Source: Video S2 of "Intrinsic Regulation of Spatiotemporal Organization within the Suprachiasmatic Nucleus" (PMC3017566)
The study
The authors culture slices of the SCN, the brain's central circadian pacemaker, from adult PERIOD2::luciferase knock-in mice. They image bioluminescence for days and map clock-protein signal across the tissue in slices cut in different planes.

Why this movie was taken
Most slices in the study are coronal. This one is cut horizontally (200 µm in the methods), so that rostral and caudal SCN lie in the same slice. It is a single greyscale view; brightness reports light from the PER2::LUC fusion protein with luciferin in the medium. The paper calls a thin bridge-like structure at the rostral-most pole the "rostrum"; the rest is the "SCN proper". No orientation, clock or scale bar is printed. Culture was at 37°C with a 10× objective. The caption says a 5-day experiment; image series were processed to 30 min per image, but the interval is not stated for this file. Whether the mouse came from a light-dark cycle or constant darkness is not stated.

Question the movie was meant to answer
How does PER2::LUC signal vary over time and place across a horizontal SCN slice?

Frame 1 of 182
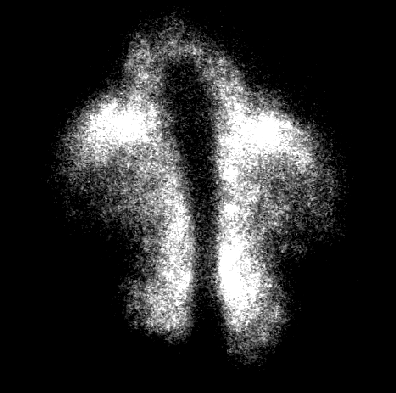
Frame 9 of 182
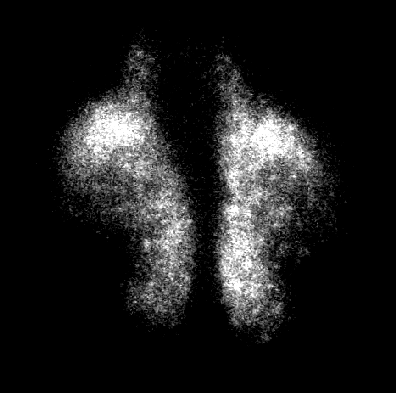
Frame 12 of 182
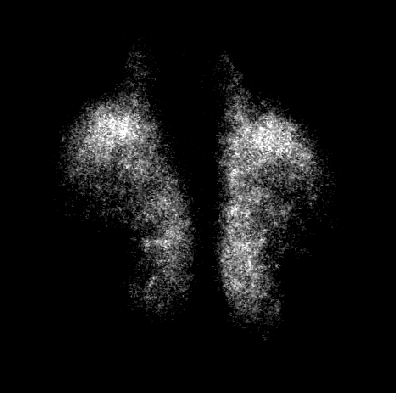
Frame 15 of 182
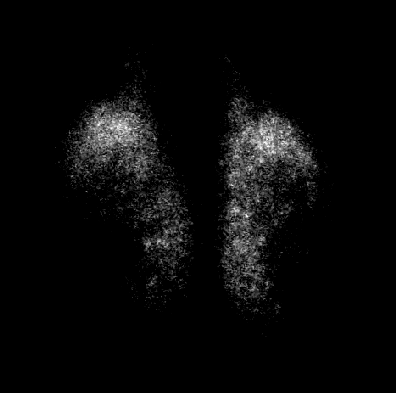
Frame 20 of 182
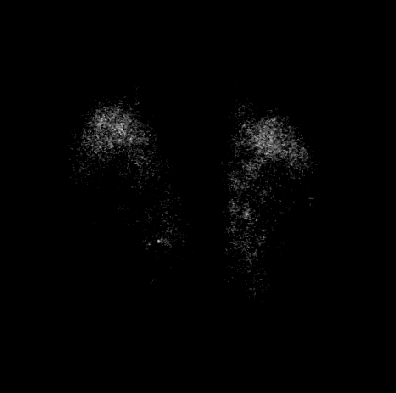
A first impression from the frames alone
PER2 crests converge on the rostral patches from two early poles. Frames: in each observed fall the arch apex and the caudal tips dim while the patches are still bright. Measured crests in the summary put the apex about 5 frames, and the tips almost as much, ahead of the patches in cycles 2-4, with the mid-strips in between. A single rostral-to-caudal or caudal-to-rostral wave would not give this pattern. Established: caudal-to-rostral and medial-to-lateral waves are reported in rat horizontal slices. Inference: the early apex may be a second leading pole, separated from the caudal one by the late patches. The roughly constant lead suggests phase locking.

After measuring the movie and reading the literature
Two ends of brain clock peak first
In one flat slice of the mouse brain clock, clock-protein light peaked about two hours earlier at the front bridge and the back tips than in two bright spots between them, a pattern the source paper already shows as a colour map.

The suprachiasmatic nucleus is a population of cellular clocks that do not peak together. This movie shows one horizontal slice, with the rostral bridge at the top and the caudal tips at the bottom. The first reader thought that bridge apex and tips peak before the bright rostral patches between them.

What cannot be tested here comes first. Whether the early ends are coupled, independent or driven needs cuts, drugs or more slices. The only other movie is coronal and lacks the bridge.

The timing itself is there. Comparing each apex half and each tip with the patch on its own side over three crests, the early region peaks first in 12 of 12, and still in 12 of 12 after two ways of removing trends. The raw lead is 4.2-6.5 frames, about two to three hours. The cut-off first cycle agrees. The profile along the slice rises then falls on both sides in three of three cycles, which a single wave from one end would not give.

Dimness was the main worry, because the display cuts the background to black. The arms, of similar brightness, peak after the apex in 6 of 6 comparisons, and a patch waveform dimmed and clipped stays late. Some results go the other way. Within zones dimmer pixels are somewhat earlier, and the dimmest match in cycle 3 leaves only one frame between apex and arms. A strong background drift could not be excluded from clipped data.

The reading needs narrowing. Near the crest, the early regions rise first in 8 of 12 comparisons and in none of four in cycle 4: the patches have grown broad, so part of that lead is waveform. Dividing out the crest trend shrinks the cycle-4 lead to 1.0-3.2 frames, so a constant lead, and phase locking drawn from it, are not supported. The early apex also belongs to a medial rim that precedes the outer flank in 6 of 6, the familiar medial-to-lateral order.

The source paper already plots this. Figure 4A shows an early apex, early tips and late patches in what looks like the same slice. The light-dark average in 4E repeats the early rostral tips; the constant-darkness average barely does. The text mentions a gradient across the rostrum, citing this video, and a leading caudal pole. It gives no rostrum numbers. Later horizontal-slice papers stress early caudal and late rostral tissue. The remaining novelty is the explicit two-ended reading and its persistence in one slice.

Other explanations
1. Dimness, clipping or background. For: apex is dim, background is cut to zero, dimmer pixels within zones are somewhat earlier, and the dimmest cycle-3 match leaves 1 frame. Against: arms of similar brightness are later in 6 of 6, the simulated dim patch stays late, scatter works the other way. About 5% as the main cause.
2. Waveform and damping: broad late-falling patches and decaying tips create the crest lead. For: 85% rise order fails in cycle 4 (0 of 4), envelope lead shrinks. Against: cycles 2 and 3 keep leads of 2.9-5.6 frames after either detrending, and rises agree 8 of 8 there. About 10% as main cause; a clear contributor in cycle 4.
3. Independent rostral pacemaker locked to a caudal one. For: stable order over three crests. Against: no cut, drift or perturbation evidence; apex continuous with an early medial rim. About 10%, as a mechanism under the main account, not an alternative to it.
4. Single monotonic rostrocaudal wave: contradicted on both sides in 3 of 3 cycles in this slice.

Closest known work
Nearest: PMC3017566 (source, opened): the pattern is plotted in 4A and in the LD average of 4E. Left as new: only the explicit two-ended reading and its persistence over three further crests in one slice.
PMC9578605 (opened, passages): rat horizontal slices, Per2::dLuc; wave caudal to rostral and medial to lateral. Same early caudal and medial, late rostrolateral; no early rostral apex in the passages read.
PMC8431825 (opened, passages): mouse PER2::LUC; horizontal slices caudal about 5 h advanced, rostral about 5 h delayed. Same caudal lead; rostral aspect described as late, which differs from an early apex.
PMC5557852 (opened, passages): mouse horizontal pixel maps; Per1-luc in long days has a lagging open ring, intermediate posterior end, early centrum. Different reporter and photoperiod; no rostral apex described.
PMC11918361 (opened, passages): volumetric PER2 with model, caudal-to-rostral flow; no rostrum phase in the passages read.

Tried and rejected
Rejected as main cause: dimness and floor clipping, scatter, movement of 3-4 px, duplicated frames. Background drift is only bounded: slopes up to 0.3 grey levels/frame are harmless, larger ones break the fit. Not decidable: a different period at the apex, from two noisy intervals. Rejected from the first reading: the constant lead, and phase locking as a conclusion. Corrected from my first draft: the cycle-2 detrended leads were misquoted there; a check gives 5.5/5.7 (apex) and 5.1/5.2 (tips).

